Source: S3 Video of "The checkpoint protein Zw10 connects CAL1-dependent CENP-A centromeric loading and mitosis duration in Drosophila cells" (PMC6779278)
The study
The authors work in cultured Drosophila S2 cells. They change the levels of CAL1, the chaperone that loads the centromeric histone CENP-A, and of other centromere and checkpoint proteins, and test what this does to CENP-A loading and to mitosis.

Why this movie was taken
It is the control of a live-imaging comparison. The cells carry a copper-inducible CAL1-V5 construct (pMT-CAL1-V5), but no induction was done here; the companion movie shows induced cells. H2B-GFP marks chromatin and mCherry-Tubulin marks microtubules, including the mitotic spindle. The colours are not stated in the caption; green appears to be H2B-GFP and grey mCherry-Tubulin. Single panel, wide-field DeltaVision microscope, 60X, 25°C. Cells were filmed for 16 h; this clip is a 13-frame excerpt, one frame every 3 min, with a printed clock from 0 to 36 min. Scale bar 5 µm.

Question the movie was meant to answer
How do the chromatin and microtubules of a control cell change over time, and how long does mitosis take?

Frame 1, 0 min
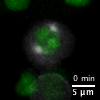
This S2 cell is in prophase, preparing to divide its chromosomes: its two centrosomes have already separated to nearly opposite sides of the nucleus, and each nucleates a compact aster of mCherry-Tubulin. The nuclear envelope still seems to act as a barrier, because tubulin fills the cytoplasm as a haze while H2B-GFP stays within a smooth-edged nucleus about 6 µm across. The chromatin is mottled but not yet resolved into separate chromosomes. Its brightest patch is probably pericentromeric heterochromatin, which clusters in Drosophila nuclei, although early condensation could contribute.

Normally, the asters' microtubules gain access to the chromosomes as the envelope becomes permeable, and kinetochores built on CENP-A chromatin capture them. The spindle checkpoint holds back anaphase until kinetochores are properly attached. CAL1 loads CENP-A, so it helps determine where kinetochores form, and the study asks whether changing its level also changes how mitosis runs. This uninduced cell supplies the baseline: how quickly a spindle forms, the chromosomes align and the sisters part. A single frame cannot show how long the cell has been in prophase, so timing is best counted from envelope breakdown. The neighbouring nuclei show no spindle and are probably in interphase.

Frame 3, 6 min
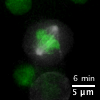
The cell has entered prometaphase: microtubules from both poles now reach into the chromatin and are building a bipolar spindle. At 3 min the asters still sat outside a rounded nucleus, but the earlier exclusion of soluble mCherry-Tubulin from it had already faded, so the envelope may have begun to leak by then, although focus could contribute. By 6 min tubulin bundles run through the H2B-GFP mass from pole to pole and tubulin signal there is over twice that of the surrounding cytoplasm, so microtubules gained entry between 3 and 6 min. In S2 cells the envelope first opens at the poles, and membranes and lamina disassemble only gradually during prometaphase (PMC6003134), so "breakdown" is probably partial here.

The poles stay about 6–6.5 µm apart, as expected if the prophase separation had already set the spindle axis. The chromatin has become brighter, denser and lobed, which fits continued condensation and microtubules starting to move chromosomes. It now lies mostly across the spindle, but with a protruding lobe and an uneven edge, so alignment is incomplete. Some bundles are probably kinetochore fibres; without a kinetochore marker, attachment cannot be confirmed. Mitotic timing can start from this microtubule entry at 3–6 min.

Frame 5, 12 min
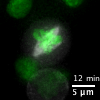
The cell is still in prometaphase, but its spindle has matured from two asters joined by a few bundles into a dense, tapered bipolar array. The poles moved from about 6 to 8 µm apart by 9 min and then held roughly steady, while mCherry-Tubulin shifted from compact polar spots into the spindle body. The likely cause is motors such as the kinesin-5 Klp61F sliding antiparallel microtubules apart while kinetochore fibres thicken; the steady length suggests outward and inward forces are near balance.

The chromosomes are not yet aligned. H2B-GFP has resolved into lobes and finger-like projections, probably condensed arms splayed outside the spindle, as expected if centromeres are held on microtubules while arms are pushed outward. Chromatin also extends along the axis, close to one pole, although projection of out-of-focus chromosomes could exaggerate this. No sister separation is visible 6–9 min after envelope breakdown, consistent with an active checkpoint, which is not itself marked here.

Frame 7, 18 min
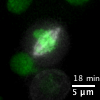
The cell stays in prometaphase and is still rearranging its chromosomes rather than lining them up. The chromatin that lay within about 1 µm of one pole at 12 min has drawn back to about 2 µm from it. By 15 min, other chromatin had begun to extend toward the opposite pole, and a hooked H2B-GFP projection now lies about 1 µm from that pole while the bulk remains near the spindle middle. The poles are still about 7–8 µm apart, although the spindle axis has swung by some 15° and partly back, so the spindle keeps its length while its contents shift.

This change of side fits individual chromosomes with one-sided or immature attachments being pulled poleward and released while others congress; rotation or tilt of the spindle could produce part of it. The arms on the outer flank have merged into a rounded lobe, probably as they compact or swing out of view. mCherry-Tubulin resolves into separate strands near the poles, probably kinetochore fibres bundling. No gap splits the chromatin into two sets, so anaphase has not visibly begun 12–15 min after microtubules entered the nucleus, as expected if unattached kinetochores keep the checkpoint on.

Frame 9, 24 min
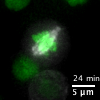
The cell is still in prometaphase: its chromosomes are packing together, but they have not yet settled at the spindle middle. The hooked projection seen at 18 min has disappeared into the main mass, yet the H2B-GFP remains displaced toward the same pole, with its edge about 1–1.4 µm from that spindle end and about 2 µm from the other at both 21 and 24 min. The poles remain roughly 7–7.5 µm apart, so the chromosome mass is off-centre within a spindle of steady length. A stronger or earlier set of attachments to one pole could hold it there, with kinetochores still waiting for balanced opposing pull; a tilted spindle could exaggerate the offset.

Chromosome arms splay out on both flanks, as expected if chromokinesins push arms away while centromeres are held on fibres, and the mass is still thicker along the axis than a tight metaphase plate would be. The pole nearer the chromosomes has become broad, with several tubulin strands ending separately, while the other tapers to a narrow tip; its fibre ends may be loosely focused or seen at an angle. The chromatin does not split between 21 and 24 min, so anaphase is not evident 18–21 min after microtubule entry.

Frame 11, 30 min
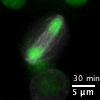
The cell has entered anaphase and is now well into it, so its checkpoint has presumably been satisfied. Its chromosomes centred only just beforehand: at 27 min they formed a compact band about 2 µm from each bundled spindle end, with arms splayed outward, ending the one-sided offset of the previous frames. At that moment one pole carried a small tubulin focus about 1 µm beyond its fibre bundle, probably a centrosome loosely coupled to the fibre ends. By 30 min H2B-GFP forms two well-separated masses about 7.5 µm apart, so anaphase began 21–27 min after microtubule entry. APC/C activation and separase cleavage of cohesin probably triggered this.

Two movements contributed. Each chromosome set moved about 2 µm closer to its pole (anaphase A), probably as kinetochore fibres shortened. The poles, counting the outlying focus, also separated from nearly 9 to 12 µm (anaphase B), probably through antiparallel sliding with reduced minus-end depolymerization. The two movements often coincide in S2 cells (PMC3080273), but 3-min sampling cannot order them here. The remaining mCherry-Tubulin bundles spanning the gap are probably interpolar microtubules, a forming central spindle. Each mass has arms trailing toward the midzone, as expected if centromeres lead, and no chromatin bridge or laggard is visible. The cell has elongated, but no furrow is evident yet.

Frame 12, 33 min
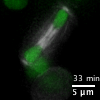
The cell is moving from late anaphase into early telophase, and its separation is now almost entirely anaphase B. The poles moved from about 12 to 14.5 µm apart and the chromatin masses from about 7.5 to 10 µm, while each mass stayed about 2 µm from its pole, so anaphase A was essentially finished by 30 min. The pole separation, roughly 0.9 µm/min, matches the 0.017 µm/s reported for anaphase B in S2 cells (PMC3080273).

The continuous pole-to-pole microtubule array has broken up. Tubulin has largely gone from the regions around the chromosomes, probably as kinetochore fibres disassemble, leaving flattened asters near the cell ends and brighter, more tightly gathered bundles between the daughters: the central spindle. Probably PRC1/Feo and the kinesins Klp61F and Pavarotti crosslink and slide antiparallel microtubules there.

Both H2B-GFP masses have lost most of their trailing arms, becoming smooth-edged and dimmer though still elongated along the axis. This fits arms being gathered in and perhaps early decondensation with envelope reassembly, though focus could contribute. No bridge or laggard spans the gap; the extra chromatin touching one daughter is probably the interphase nucleus that has lain beside this pole since early in the movie. A cleavage furrow is still not clear.

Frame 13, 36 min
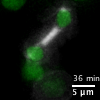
The cell has reached telophase and is remodelling its spindle for cytokinesis. Anaphase B has essentially stopped: the H2B-GFP masses remain about 10 µm apart, while the centrosomal tubulin foci have come in from about 14.5 to 12.5 µm, chiefly at one end, and now sit against or over the daughter nuclei. The flattened asters have shrunk to compact spots, probably as astral microtubules depolymerize, although tilt could shorten the apparent spacing.

Between the daughters, the separate mCherry-Tubulin bundles have merged into one brighter rod about 5 µm long and 1.5 µm wide, down from about 2.5 µm across. The rod is almost equally thin along its length, so crosslinkers such as Feo and centralspindlin are probably bundling it, rather than a contractile ring pinching it at one place. The cell outline, straight-sided at 33 min, is now notched on opposite sides between the daughters, which fits furrowing or bending of the dividing cell; no actomyosin is marked, and completed cytokinesis is not shown.

Both daughter nuclei have rounded up, consistent with envelope reassembly, and no chromatin bridges them. The neighbouring nucleus remains separate. From microtubule entry, this control cell took 27–33 min to form rounded daughter nuclei, most of it before anaphase.

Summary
A dividing cell builds a microtubule spindle that captures chromosomes at kinetochores. The checkpoint normally delays sister separation until attachments are adequate. At 0 min this S2 cell was in prophase, with two mCherry-Tubulin asters flanking a nucleus that still excluded tubulin. The exclusion had faded by 3 min, and between 3 and 6 min microtubules entered the chromatin. The spindle lengthened from about 6 to 8 µm by 9 min, then kept a length of about 7–8 µm while the chromosomes moved within it. H2B-GFP reached within about 1 µm of one pole at 12 min, shifted toward the opposite pole by 18 min and stayed off-centre through 24 min; only at 27 min was it a compact, centred band. By 30 min the sister sets were 7.5 µm apart, through poleward movement and pole separation. Further spindle elongation carried them to about 10 µm by 33 min, as the pole-to-pole array broke up into end asters and a central spindle. At 36 min the daughter nuclei were rounded and the central spindle had become one tight, evenly thin rod, probably through microtubule crosslinking. Forces, attachments and checkpoint activity are inferred from the movements.

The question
The movie answers how chromatin and microtubules change clearly for this one cell: bipolar spindle assembly (6–12 min), one-sided chromosome positions that change sides (12–24 min), a centred band (27 min), separation without visible laggards or bridges (30–33 min), and rounded nuclei with a central spindle rod (36 min). It answers duration partly. Counting from microtubule entry (3–6 min), anaphase began 21–27 min later, between the 27 and 30 min frames, and rounded daughter nuclei formed 27–33 min later. Other work reports about 40–50 min from envelope breakdown to telophase in flattened S2 cells (PMC3080273). Counted the same way, the CAL1-induced companion cell began anaphase after about 12–18 min, but one cell per condition cannot show an effect or a typical control duration and its spread. Prophase onset and completed cytokinesis lie outside the clip.

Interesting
1. Chromatin lay close to one pole at 12 min, closer to the other at 18–24 min, and was centred only at 27 min, with sisters apart by 30 min. Late balancing of attachments may set mitotic length, with quick checkpoint release afterwards. Confidence is moderate because of 3-min sampling and projection. Filming every 10–20 s with kinetochore and Mad2 or BubR1 reporters would test this.

2. One pole was broad at 21–24 min, while the narrow pole carried a tubulin focus about 1 µm beyond its fibre bundle at 27 min, yet anaphase was bipolar. Fibre focusing and centrosome attachment may be partly separable; loss of Asp causes unfocused poles and detached centrosomes in S2 cells (PMC10047693). Confidence is low, since tilt could mimic it. Three-dimensional imaging with centriole and Asp markers, plus Ncd or Asp depletion, would test this.

3. Between 33 and 36 min the tubulin foci drew in from 14.5 to 12.5 µm while the nuclei stayed 10 µm apart. Centrosomes may move onto the reforming nuclei as asters shrink. Confidence is low to moderate because tilt or loss of astral signal could contribute. Centrosome and nuclear-envelope markers in three dimensions, with dynein inhibition, would test it.

